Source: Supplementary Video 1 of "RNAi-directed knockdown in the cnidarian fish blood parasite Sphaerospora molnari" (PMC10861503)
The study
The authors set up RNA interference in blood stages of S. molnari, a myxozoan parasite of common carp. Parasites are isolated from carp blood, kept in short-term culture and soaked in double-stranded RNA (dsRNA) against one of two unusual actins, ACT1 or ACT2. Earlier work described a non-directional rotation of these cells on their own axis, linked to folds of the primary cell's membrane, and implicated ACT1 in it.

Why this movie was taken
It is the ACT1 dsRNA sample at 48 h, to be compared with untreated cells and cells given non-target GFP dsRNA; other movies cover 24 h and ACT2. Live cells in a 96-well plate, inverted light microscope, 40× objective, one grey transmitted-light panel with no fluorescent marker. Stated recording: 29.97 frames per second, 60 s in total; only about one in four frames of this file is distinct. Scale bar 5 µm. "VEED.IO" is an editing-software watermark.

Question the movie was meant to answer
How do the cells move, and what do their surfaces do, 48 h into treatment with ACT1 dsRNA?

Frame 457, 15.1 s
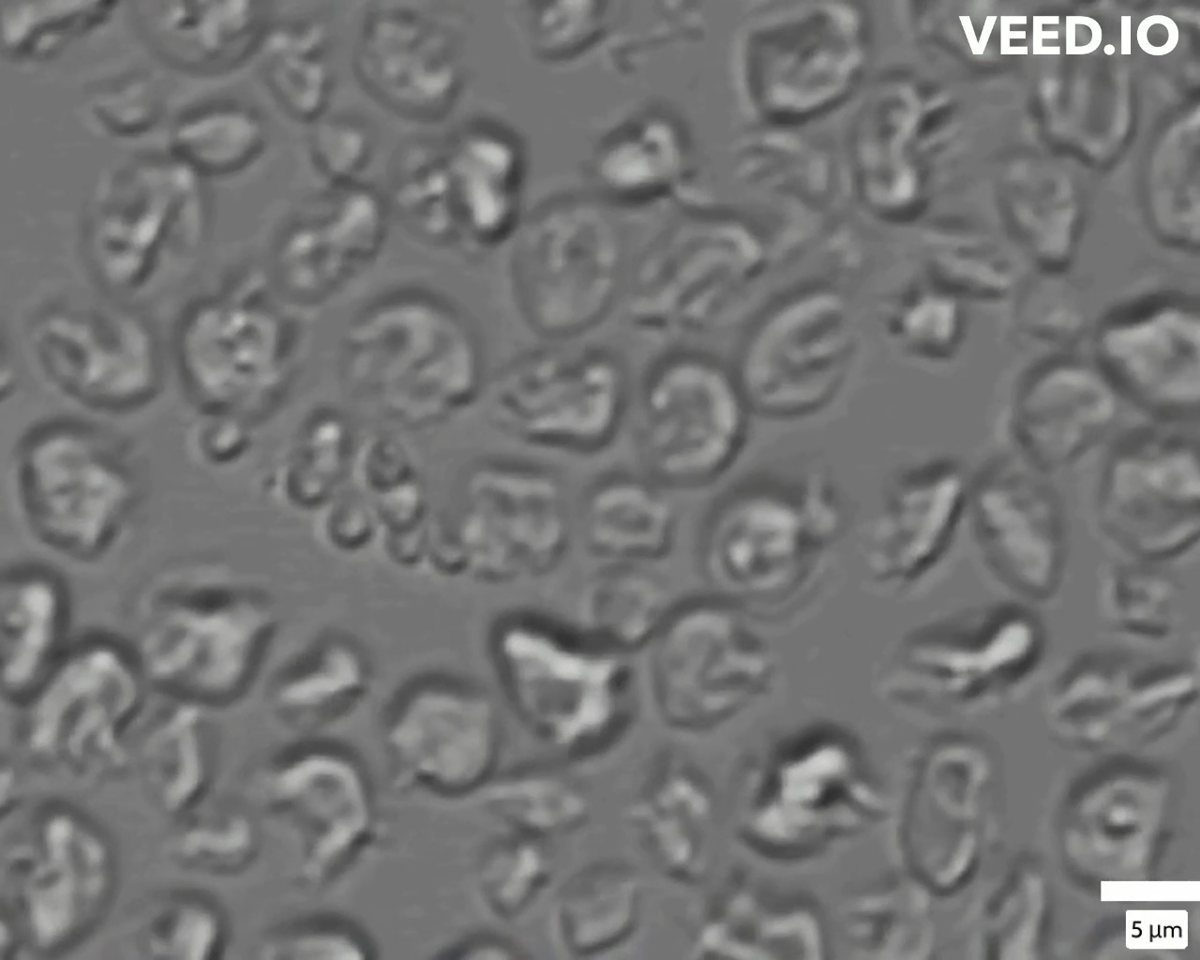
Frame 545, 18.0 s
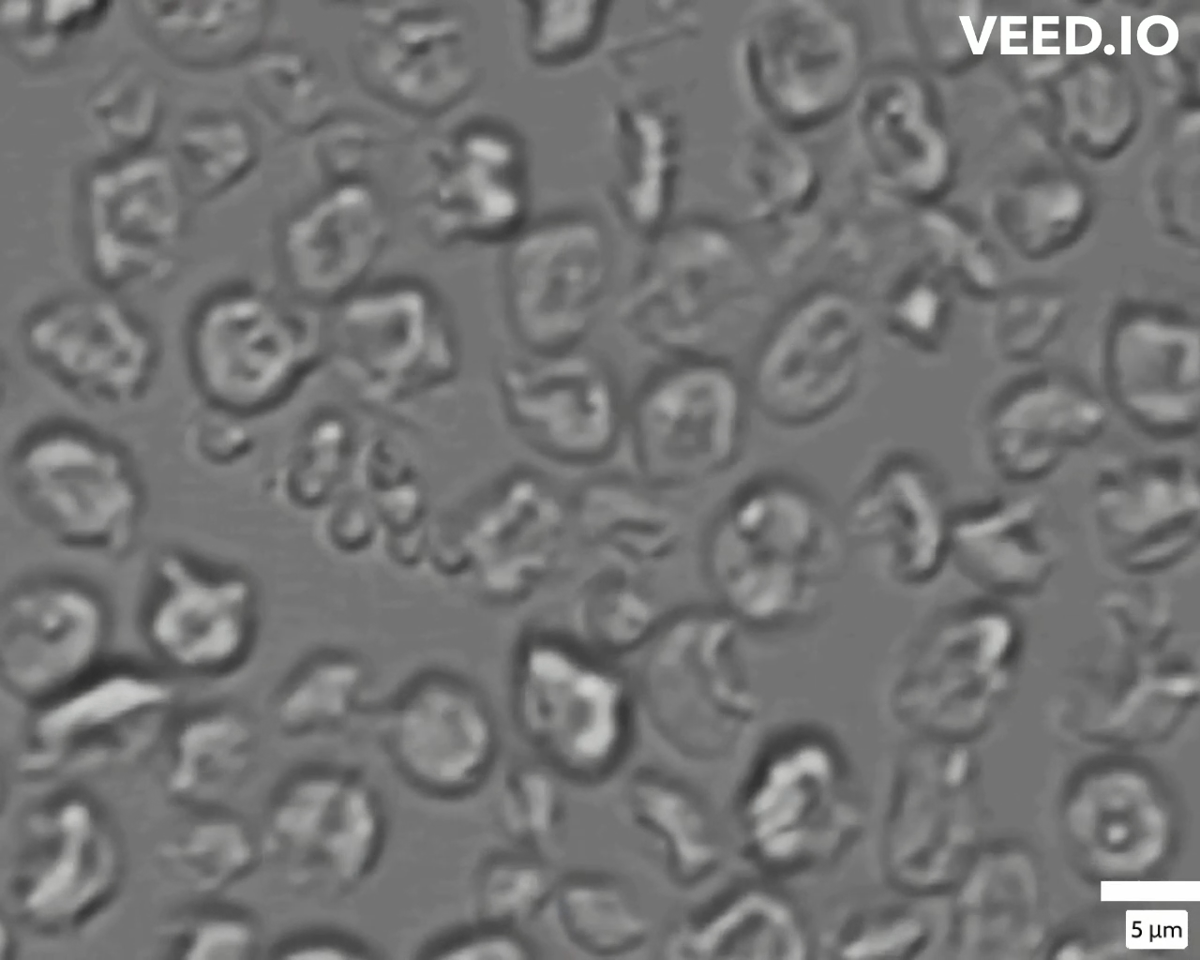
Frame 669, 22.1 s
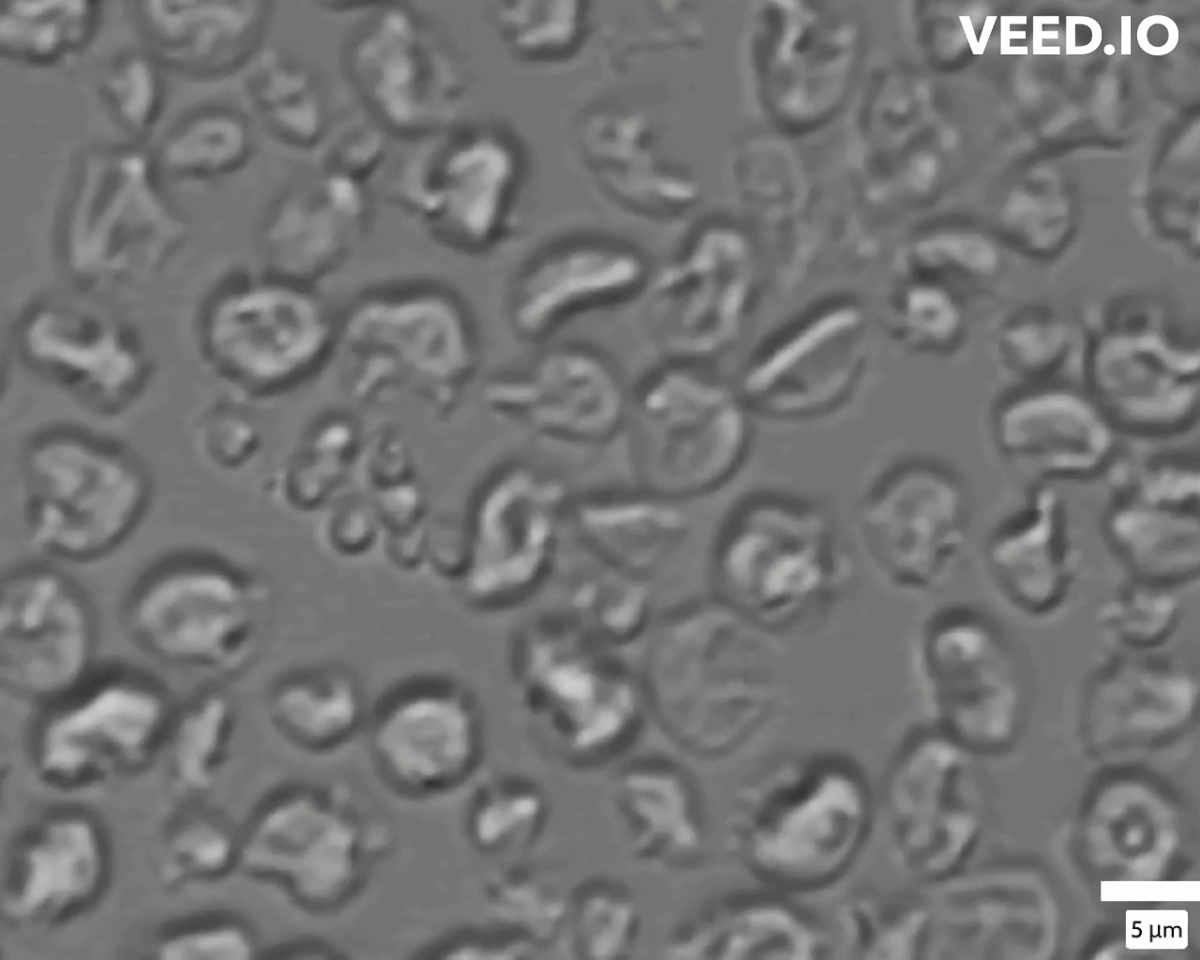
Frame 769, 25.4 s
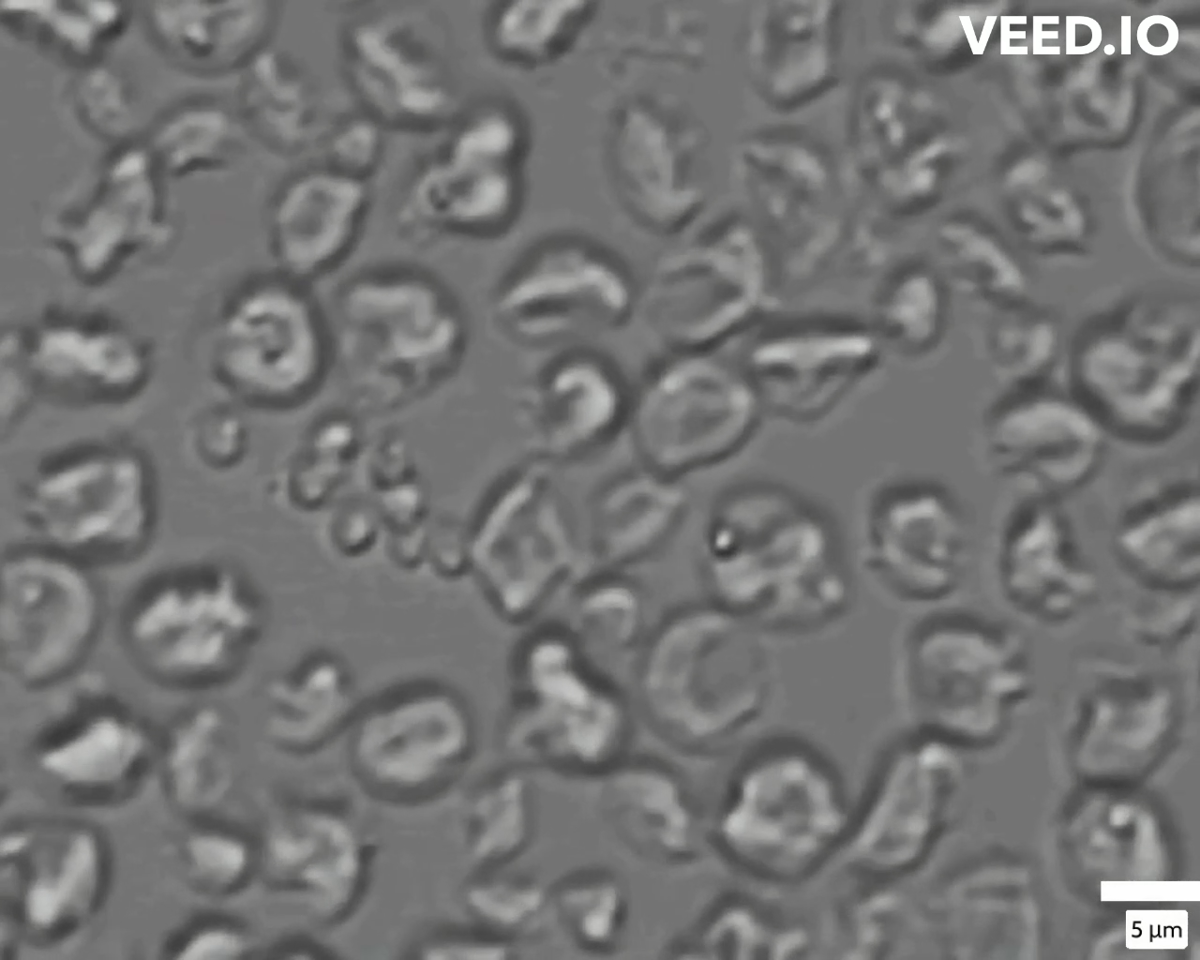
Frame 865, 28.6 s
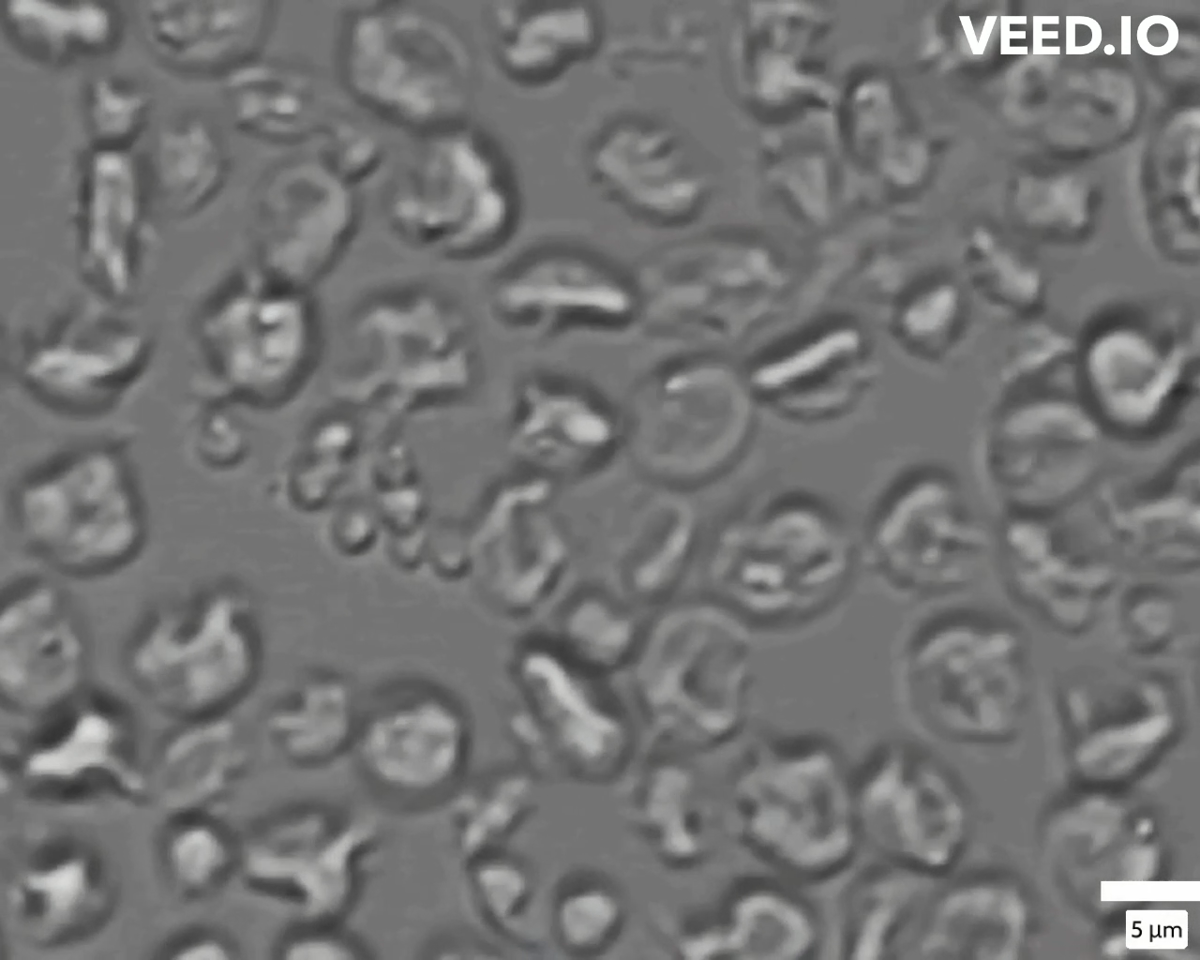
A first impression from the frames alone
One primary cell keeps its folding side facing the same way for about 40 s. Seen: this cell's margin facing away from the bright notched neighbour carries the spikes, clefts and lips at 13.7-18.0, 25.4 (open side of the crescent), 28.6-33.6, 35.9-42.8 and 48.0-53.1 s, while the opposite margin is mostly smooth. The notes describe each opening separately but not this fixed side. Known: untreated cells are described as reabsorbing folds and raising new ones elsewhere while turning in changing directions. Inference: a stable front of cortical activity without rotation is what 'folding kept, axial turning lost' would look like in one cell. Fold site choice and fold formation could be separable, with ACT1 perhaps needed to move the active site around the cell. A neighbour pressing on the smooth side, or local substrate attachment, could also pin the polarity.

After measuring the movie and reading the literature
A parasite cell's long-lasting folding side isn't treatment-specific
One actin-knockdown parasite puts out most of its surface folds on one loosely fixed side in two stretches of about 8 and 25 seconds, but all five control cells measured the same way held a side at least as long, so the movie does not link this to loss of the actin.

Tests that limit the answer come first. Equally long persistence in control cells was checked, and it came out against the ACT1 reading. Replicate ACT1 recordings, blinded scoring and a direct measure of the target's rotation were not possible.

The broad, thin cell (1 of 1 named) is visibly lopsided. Its spikes, clefts and lips lie on the right or upper right from about 11 to 19 s, and mostly on the right half from about 32 to 57 s, with the side against its bright neighbour mostly smooth. 'The same way for about 40 s' is too strong. From about 20 to 28 s it is a smooth flat disc, and near 49-54 s there are projections below too. A rim-irregularity measure leans right in 71% of frames from 13.7 to 54.8 s, weakly, and in only 0-53% during the stages between 18 and 33.6 s. Frame differences showed no consistent side. No splice or repeat was found.

The controls decide the interpretation. Tracked by hand with the same fixed disc, 3 of 3 GFP cells and 2 of 2 untreated cells at 48 h had longer one-sided runs (27.6-49.2 s raw, 26.3-40.8 s bias-corrected) than the target (25.7 and 16.4 s). The clearest, an isolated GFP cell, visibly holds folds to the right and lower right from about 25 to 62 s, its granules staying on the smooth side from about 36 s. By eye the untreated holds were shorter, about 17-24 s.

Evidence the other way: automatic tracks gave corrected medians of only 12-13.5 s, below about 23 s for six hand-picked ACT1 cells, and only 20 of 60 moving tracks reached the target's corrected run. Cell size and tracking differ between these sets, so I do not read this as an ACT1 effect, but cannot exclude a small one. Hand tracking may lengthen runs, and shared lighting does so. A 58 s run quoted earlier was an inert body and is withdrawn.

All four figures and the supplementary PDF, and the text passages read, report lost axial motility with folding kept, but plot no fold position. The nearest paper describes folds arising on different sides, without a leading edge; one-ended protrusion is known in Ceratomyxa puntazzi. What remains new is small: a slow fold-side bias in five hand-picked control cells. Its cause (neighbour contact, internal cells or cortical polarity) is untested.

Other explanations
1. ACT1 knockdown stabilises the active site (first reader): about 6%. For: ACT1 hand-tracked median 23 s against automatic medians of 12-13.5 s elsewhere. Against: by the same hand method 5 of 5 controls are longer than the target; the other 5 ACT1 cells run 18.0-41.6 s raw, no longer than controls.
2. Neighbour contact hides or pins folds on the smooth side: possible contributor here, about 30% (not exclusive). For: smooth side abuts the neighbour, folds face empty space. Against as a general need: 1 of 1 GFP cell checked at fine sampling was isolated. Isolated versus crowded not systematically tested.
3. Internal cells set the smooth side: about 25% (not exclusive). For: granules on the smooth side in 1 GFP cell. Untested in the target.
4. Lighting bias: real, mean direction 49 deg in ACT2 48 h and 20 deg in GFP 48 h; correction shortens many runs. It does not create visible spikes.
5. Sampling or editing artefact: unlikely.

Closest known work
PMC5159882 (opened at passages), nearest: MFIT description. Same: folds come and go in 0.5-1 s, cell stays on the spot. Differs: says new folds emerge elsewhere, on different sides simultaneously, no leading edge. Left as new: a one-sided bias lasting tens of seconds in 5 hand-picked control cells.
PMC3292617 (opened at passages): Ceratomyxa puntazzi, F-actin and filopodia polarised at one end, with directed crawling. Same: one-ended protrusion in a myxozoan. Differs: migration, species, no knockdown.
PMC10861503 (opened): source; same movie, no fold-side analysis.
PMC6843538 and PMC6805013 (abstracts only): C. shasta protrusions; neutrophil bleb-based polarity.

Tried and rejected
Frame-difference kymograph: little polarity, neighbour-contaminated. Dynamic-programming contour: failed on overlay, not used. Single-frame segmentation failed in the crowded main movie. Automatic tracking gave 2 tracks in main and short ones in untreated, hence hand tracks. The 58 s ACT2 'record' of the first report is withdrawn: it is an inert round body (self-similarity 0.99); five such tracks were excluded. A second untreated cell drifted out of its crop and was dropped. By-eye scoring was not blinded.

